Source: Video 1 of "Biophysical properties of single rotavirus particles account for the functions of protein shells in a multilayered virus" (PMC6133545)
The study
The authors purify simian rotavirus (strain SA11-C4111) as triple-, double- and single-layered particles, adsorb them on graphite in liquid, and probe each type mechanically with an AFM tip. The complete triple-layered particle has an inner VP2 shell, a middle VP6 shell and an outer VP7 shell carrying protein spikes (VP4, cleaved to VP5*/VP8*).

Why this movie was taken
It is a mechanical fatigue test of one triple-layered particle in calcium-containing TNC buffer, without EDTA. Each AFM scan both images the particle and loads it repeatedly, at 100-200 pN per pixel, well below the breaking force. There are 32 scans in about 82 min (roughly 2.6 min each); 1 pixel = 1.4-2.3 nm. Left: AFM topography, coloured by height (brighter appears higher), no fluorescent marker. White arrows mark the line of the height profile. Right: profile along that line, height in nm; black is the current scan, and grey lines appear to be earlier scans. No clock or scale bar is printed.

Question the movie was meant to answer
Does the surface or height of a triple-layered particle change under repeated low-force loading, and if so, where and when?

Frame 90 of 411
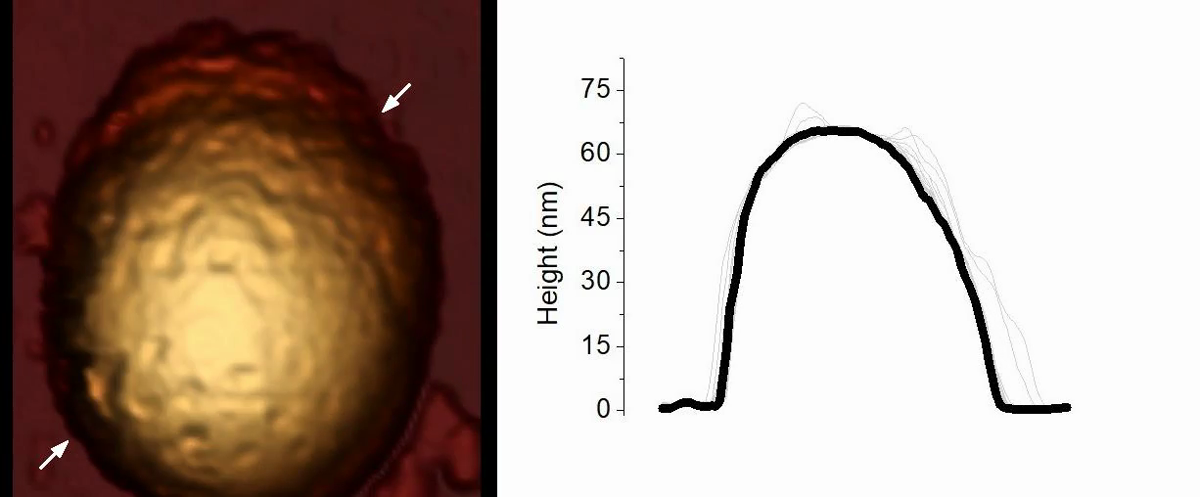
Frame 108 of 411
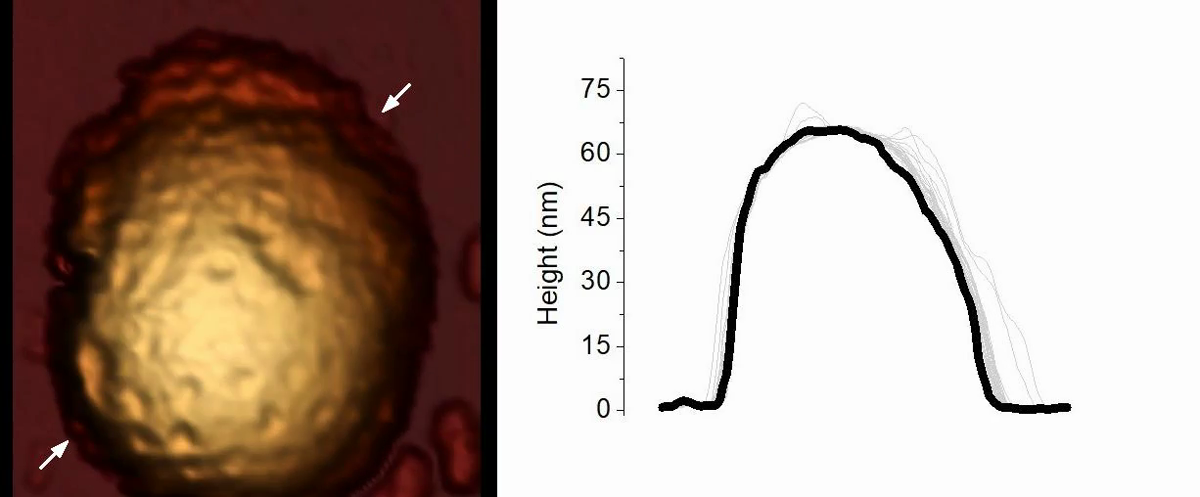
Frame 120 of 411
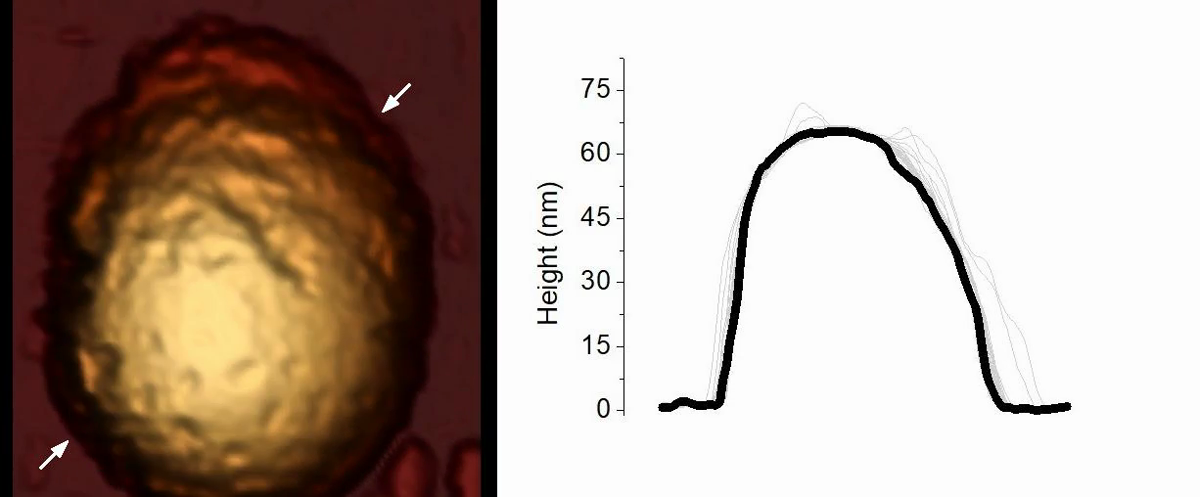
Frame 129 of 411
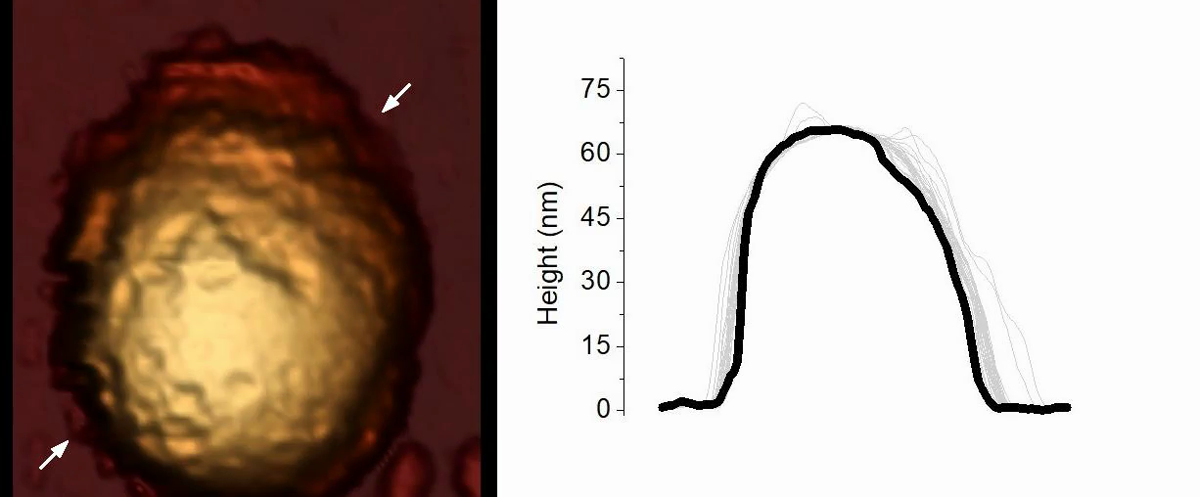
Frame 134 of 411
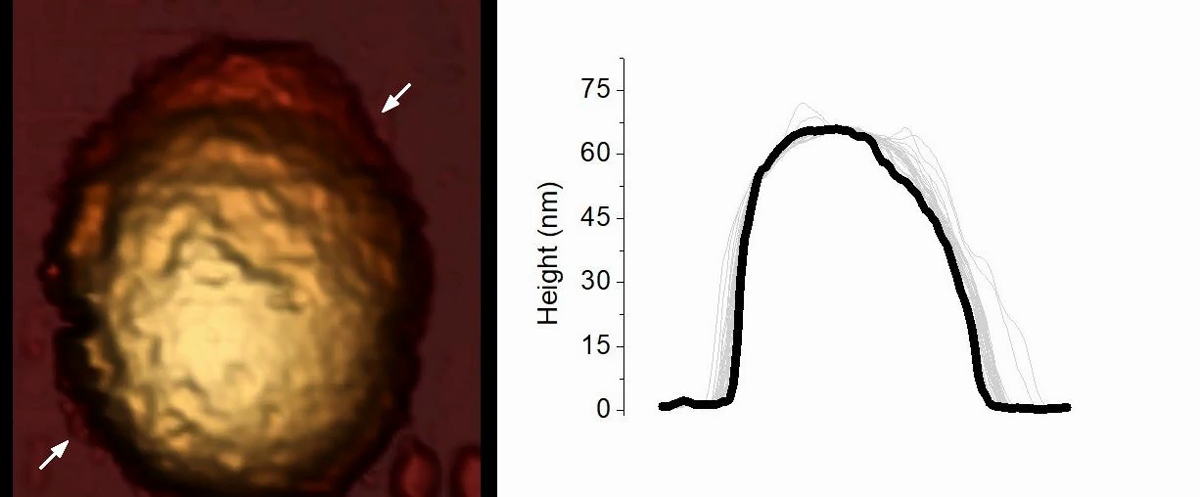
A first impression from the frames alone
The break runs straight, turns a corner, and leaves a raised crest patch above a lower level, like fracture along a protein lattice. Seen: the furrow is nearly straight over much of its length, extends mainly from one end, and meets the second groove at a definite angle instead of spreading as an irregular hole. The profile drops abruptly from about 62 to 57 nm beside the crest, with small steps below, while the crest stays at 65-66 nm. Known: VP7 and VP6 share a T=13 arrangement. Inference: VP7 may separate along lattice rows, so the coat is lost in patches and an outer-coat cap is left on the crest. That would be a crack-like route of uncoating with calcium present, different from trimer-by-trimer release.

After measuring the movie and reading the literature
Rotavirus outer coat breaks along a straight edge
In one of three rotavirus particles tapped repeatedly in calcium, a nearly straight, cornered step 2-5 nm deep opened beside the top after about an hour, as if a piece of the outermost protein coat had come away, though which layer was lost was not tested.

Two tests that the lattice claim needs could not be passed: edge directions on slope-corrected height maps (only shaded pictures and one profile exist), and a lattice control (the DLP gave none). The layer lost is also untested. What follows is one particle, 1 of 3 calcium-held intact particles viewed.

The observation holds. In the unique part of the movie (frames 1-137) a dark oblique line opens beside the crest at frame 99. It lengthens from about 54 to about 150 px at 43-49 degrees, mainly by its upper end advancing. It meets a second groove, already faintly visible, at a corner of 58-89 degrees in projection. In the last scan the corner retreats toward the crest.

It is a level change. Aligned on crest and left flank, the far side beside the edge is 1.9-2.9 nm lower at frames 108-125 and 5.0 nm lower at frames 129-133, with 3.8-4.3 nm lost further down the flank in those last scans; earlier flank loss is near noise. The maximum stays at 65-66 nm. These values bracket the paper's 3.5 nm VP7 but no scan matches it closely, and 5.0 nm leaves room for some VP6 loss, buckling or rocking. VP7 loss is the best inference, at about 0.55. A dark spot at frame 61 and feedback streaks at frames 78-89 at this site suggest tip damage as a seed.

The lattice reading is weak. One limb is near a texture axis in 5 of 8 scans, but the other matches in only 1 of 8; 19% of noise fields do as well as the first limb; peaks are not above noise; the spacing is about 19 nm where about 11 is expected.

Straight retreating edges occur in EDTA (Video 2) and in DLPs losing VP6 (Video 3), though some Video 3 edges lie along scan lines. The other calcium particles do not repeat it (0 of 2). Video 1 used the highest stated force.

Fig 5A #29 shows the break unmarked; the text calls VP7 mostly intact, and the height plot samples the unchanged crest. Adenovirus fatigue (PMC3595926) already shows defect-seeded cracks. This is a new case of a known kind: an unremarked, tip-driven step of about outer-coat depth in calcium. At one image every 2.6 min it cannot exclude trimer-by-trimer removal, and it says nothing direct about natural uncoating.

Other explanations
(1) Buckling, collapse or rocking of the far flank without protein loss: about 0.2. For: final 5.0 nm exceeds VP7, alignment residual doubles to 1.15 nm in the last two scans, the crest boundary shifts and the particle narrows. Against: sharp local step, unchanged crest, limb growing over six scans.
(2) Loss including some VP6: about 0.2. For: 5.0 nm exceeds 3.5 nm, and the paper says VP6 hardly survives VP7 removal in calcium. Against: depth never approaches 11.5 nm.
(3) Scan or tip artefact only: about 0.05. For: feedback streaks cross this spot at frames 78-89 and a transient dark spot appears there at frame 61; tip damage may have seeded the break. Against: limbs are oblique, persist, and coincide with a profile step.
(4) Straightness from shell mechanics or the scanning tip rather than lattice rows: more likely than the lattice on present evidence. Some Video 3 edges are exactly along the scan lines (frames 25-29).
(5) Trimer-by-trimer removal between images 2.6 min apart: not excluded; a straight edge is seen, the removal mode is not.

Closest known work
PMC6133545 (opened; source paper): same particle pictured; neat VP7 detachment in EDTA and clean VP6 removal from DLPs. Differs: calls VP7 mostly intact in calcium and does not analyse the edge.
PMC3595926 (passages opened; nearest outside paper): low-force AFM fatigue of adenovirus; penton vacancies seed cracks that grow, and merge in immature particles; mature crumbling follows no pattern related to virus geometry. Same: defect-seeded crack growth under scanning. Differs: one capsid layer, no coat peeling.
Left as new: only that one calcium-held rotavirus TLP, without indentation or EDTA, shows a growing straight step of about outer-coat depth.
Abstracts only, not opened: PMC10458742 and PMC13031453 (reviews, may mention this), PMC6258952 and PMC11020617 (calcium loss and outer-layer shedding during entry).

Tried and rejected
Brightness as a height map: shading makes it non-quantitative, so heights come only from the printed profile. Left-edge profile alignment gave larger apparent loss (about 6 nm) than crest alignment; the latter is used. Slope-corrected corner angle: the image is elongated vertically (about 1.26x) and tip-broadened, so 60 versus 90 deg cannot be decided. Lattice orientation from spikes: too few spikes. First autocorrelation included the furrow area; repeated without it, with a noise control, and it did not become significant. Video 3 DLP gave only stripe-like peaks, so the lattice test has no working positive control. My first draft took the corner angles as agreeing with lattice rows more than the left limb allows; narrowed.

